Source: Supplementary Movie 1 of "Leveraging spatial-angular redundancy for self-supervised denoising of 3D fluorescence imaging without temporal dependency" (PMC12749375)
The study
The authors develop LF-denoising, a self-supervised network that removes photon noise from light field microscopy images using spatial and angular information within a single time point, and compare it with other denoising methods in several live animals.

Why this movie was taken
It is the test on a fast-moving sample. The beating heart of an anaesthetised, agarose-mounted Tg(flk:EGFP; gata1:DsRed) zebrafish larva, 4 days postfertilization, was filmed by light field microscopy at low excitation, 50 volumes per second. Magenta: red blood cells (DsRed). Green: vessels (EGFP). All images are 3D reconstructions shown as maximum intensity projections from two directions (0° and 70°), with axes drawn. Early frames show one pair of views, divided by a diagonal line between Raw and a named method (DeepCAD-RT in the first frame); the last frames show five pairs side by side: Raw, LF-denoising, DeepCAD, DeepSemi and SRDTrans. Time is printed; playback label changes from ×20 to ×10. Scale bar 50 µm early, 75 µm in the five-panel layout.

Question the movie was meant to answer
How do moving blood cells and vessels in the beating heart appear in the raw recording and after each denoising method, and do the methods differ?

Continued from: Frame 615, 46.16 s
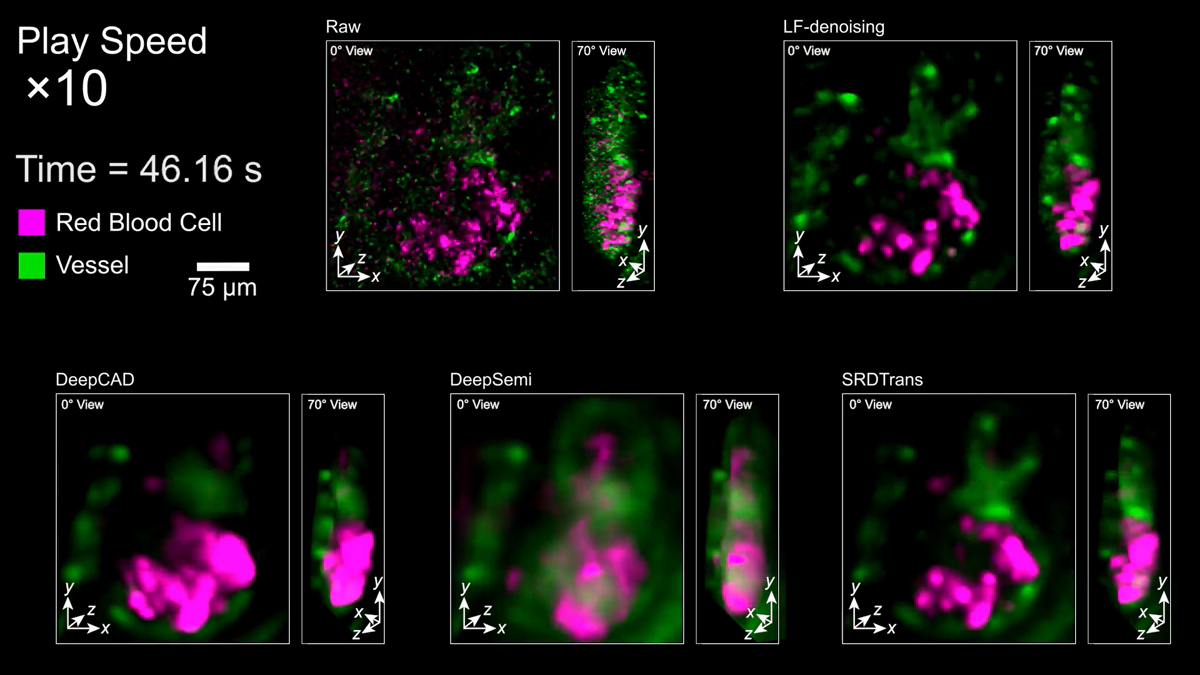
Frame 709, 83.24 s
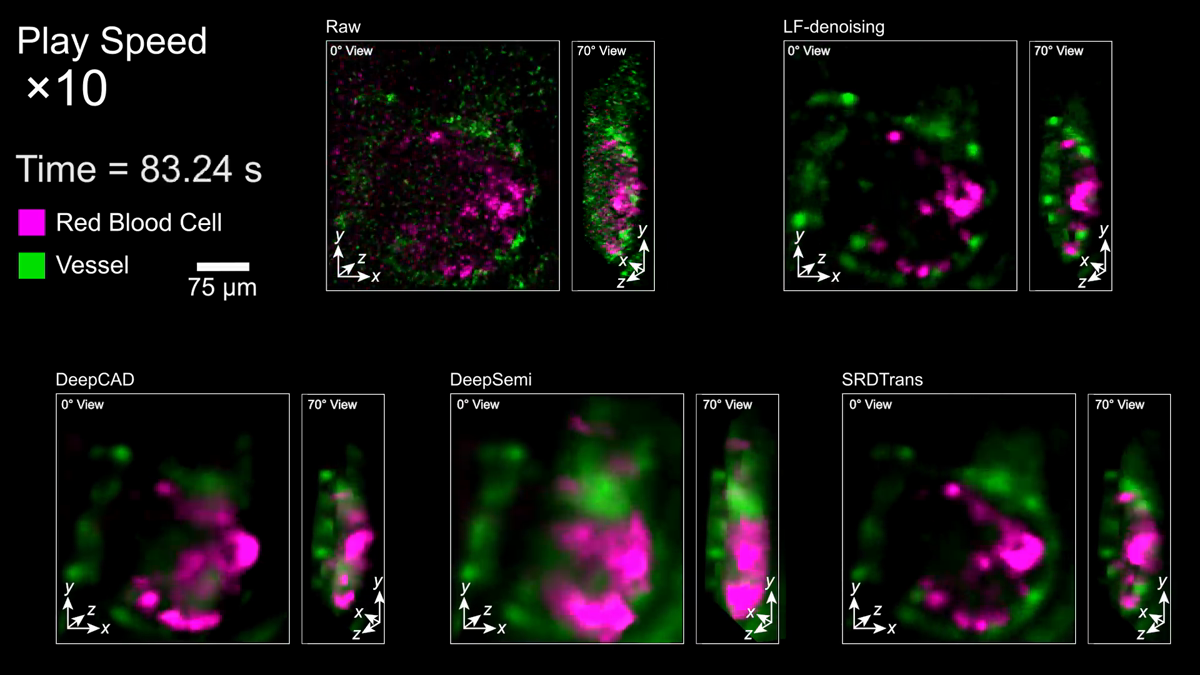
The chamber is now near its widest. After it had emptied into the pocket, cells gathered within about three volumes along its outer and lower curves as the pocket drained, and the amount of blood then levelled off with the endothelial funnel drawn up. In the last volumes a few cells appeared at the upper inner edge, while the funnel flattened into a band, moved roughly 35 µm away from the chamber's centre and spread into today's diffuse cap. Raw red-cell signal rose by less than a tenth meanwhile, so this is mainly a late change of chamber shape rather than a clear second filling.

Atrial contraction topping up a relaxing ventricle would produce such a step, but so would the chamber's upper end shifting as the pocket's wall relaxes. Neither a valve nor an atrium is resolved, so ventricle with outflow remains probable rather than shown.

A beat spans about eleven displayed volumes. If those were consecutive 20 ms volumes it would last about 0.22 s, faster than the roughly three beats per second reported in 5-day larvae (PMC11413934); if every second one is shown, about 0.45 s. The movie alone does not give the true rate.

Bright cells are fewer than at 46.16 s, so cell load probably varies between beats. LF-denoising and SRDTrans keep a cell-poor gap in the outer cluster. DeepSemi showed the chamber full when raw showed it emptiest, its beat trailing the raw one by about three volumes.

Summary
The larval heart moves blood by squeezing an endothelium-lined chamber: contracting muscle, unlabelled here, crowds the flk:EGFP endocardium and drives out DsRed red cells, then relaxation lets them back in. The chamber held blood at 2.76 s, was nearly empty at 8.28 s, when cells lay in a pocket beyond its upper end, and was refilling at 11.04 s. At 46.16 s it was full again, with the upper endothelium drawn into a funnel. At 83.24 s it was near its widest. The clock restarts between segments and the same volumes are replayed, so these times are not one continuous sequence.

Each pass shows about seven beats, evenly spaced at 11 to 12 displayed volumes, or about 11 s of printed clock, so the rhythm stayed steady. Cell groups can be followed between successive volumes, so the slow cycle is not an effect of sampling different beats. The clock is stretched: consecutive 20 ms volumes would mean a beat of about 0.22 s, faster than the roughly three per second reported in 5-day larvae (PMC11413934), and every second volume about 0.45 s. The true rate is therefore uncertain. Blood passes from chamber to pocket and new cells enter from the inner side. The chamber is probably the ventricle and the pocket its outflow, but an atrium feeding a ventricle is not excluded.

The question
The movie answers this partly. The methods clearly differ, but without a low-noise reference their accuracy can only be judged against noisy raw data. The red-cell signal in the chamber follows the raw beat almost perfectly in LF-denoising and SRDTrans (correlation 0.98 each) and well in DeepCAD (0.92). DeepSemi runs against it (−0.40), trailing by about three volumes. At 8.28 s, raw shows a nearly empty chamber; LF-denoising and SRDTrans preserve that state with discrete red-cell spots, whereas DeepCAD retains a blood pool and DeepSemi a full chamber, which would hide systole. A neighbouring vessel sways about 11 µm toward the emptying chamber in raw, LF-denoising and SRDTrans, but only about 2 to 3 µm in DeepCAD and DeepSemi, so time-averaging can make moving tissue look still. At 83.24 s, LF-denoising shows a cell-poor gap within the outer cluster most clearly; SRDTrans narrows it. LF-denoising also gives a more continuous neighbouring endothelial strand. Its advantage over SRDTrans is modest here, and no spot is proven to be one cell.

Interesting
First, before 83.24 s the chamber filled within about three volumes, then its upper endothelium moved about 35 µm outward with little further gain in red cells. Late atrial filling carrying few cells, or the chamber's upper end shifting as the pocket relaxes, could explain this. I am fairly sure of the shape change, much less of the cause; a myocardial calcium reporter and valve imaging would test it.

Second, the pocket stays loaded while the chamber is emptiest (8.28 s), then drains. The bulbus arteriosus is known to expand and recoil so that it smooths flow (PMC4735684), and the view loses many red cells while the pocket is loaded, which suits an outflow. An atrium feeding a ventricle could look similar, so my confidence is low to moderate. Tracking cells at higher volume rates, with an outflow marker such as elnb, would show direction and identity.

Third, red cells line the chamber's outer and lower curves and leave a cell-poor inner region when it is full, a pattern that recurs when the beats are averaged. Trabecular ridges, swirling inflow or uneven cell supply could explain this. The pattern is fairly clear but its cause is uncertain, and cell number varied between beats. Combining a myocardial membrane marker with cell tracking, and comparing nrg2a mutants, in which trabeculation fails (PMC5477525), would help.

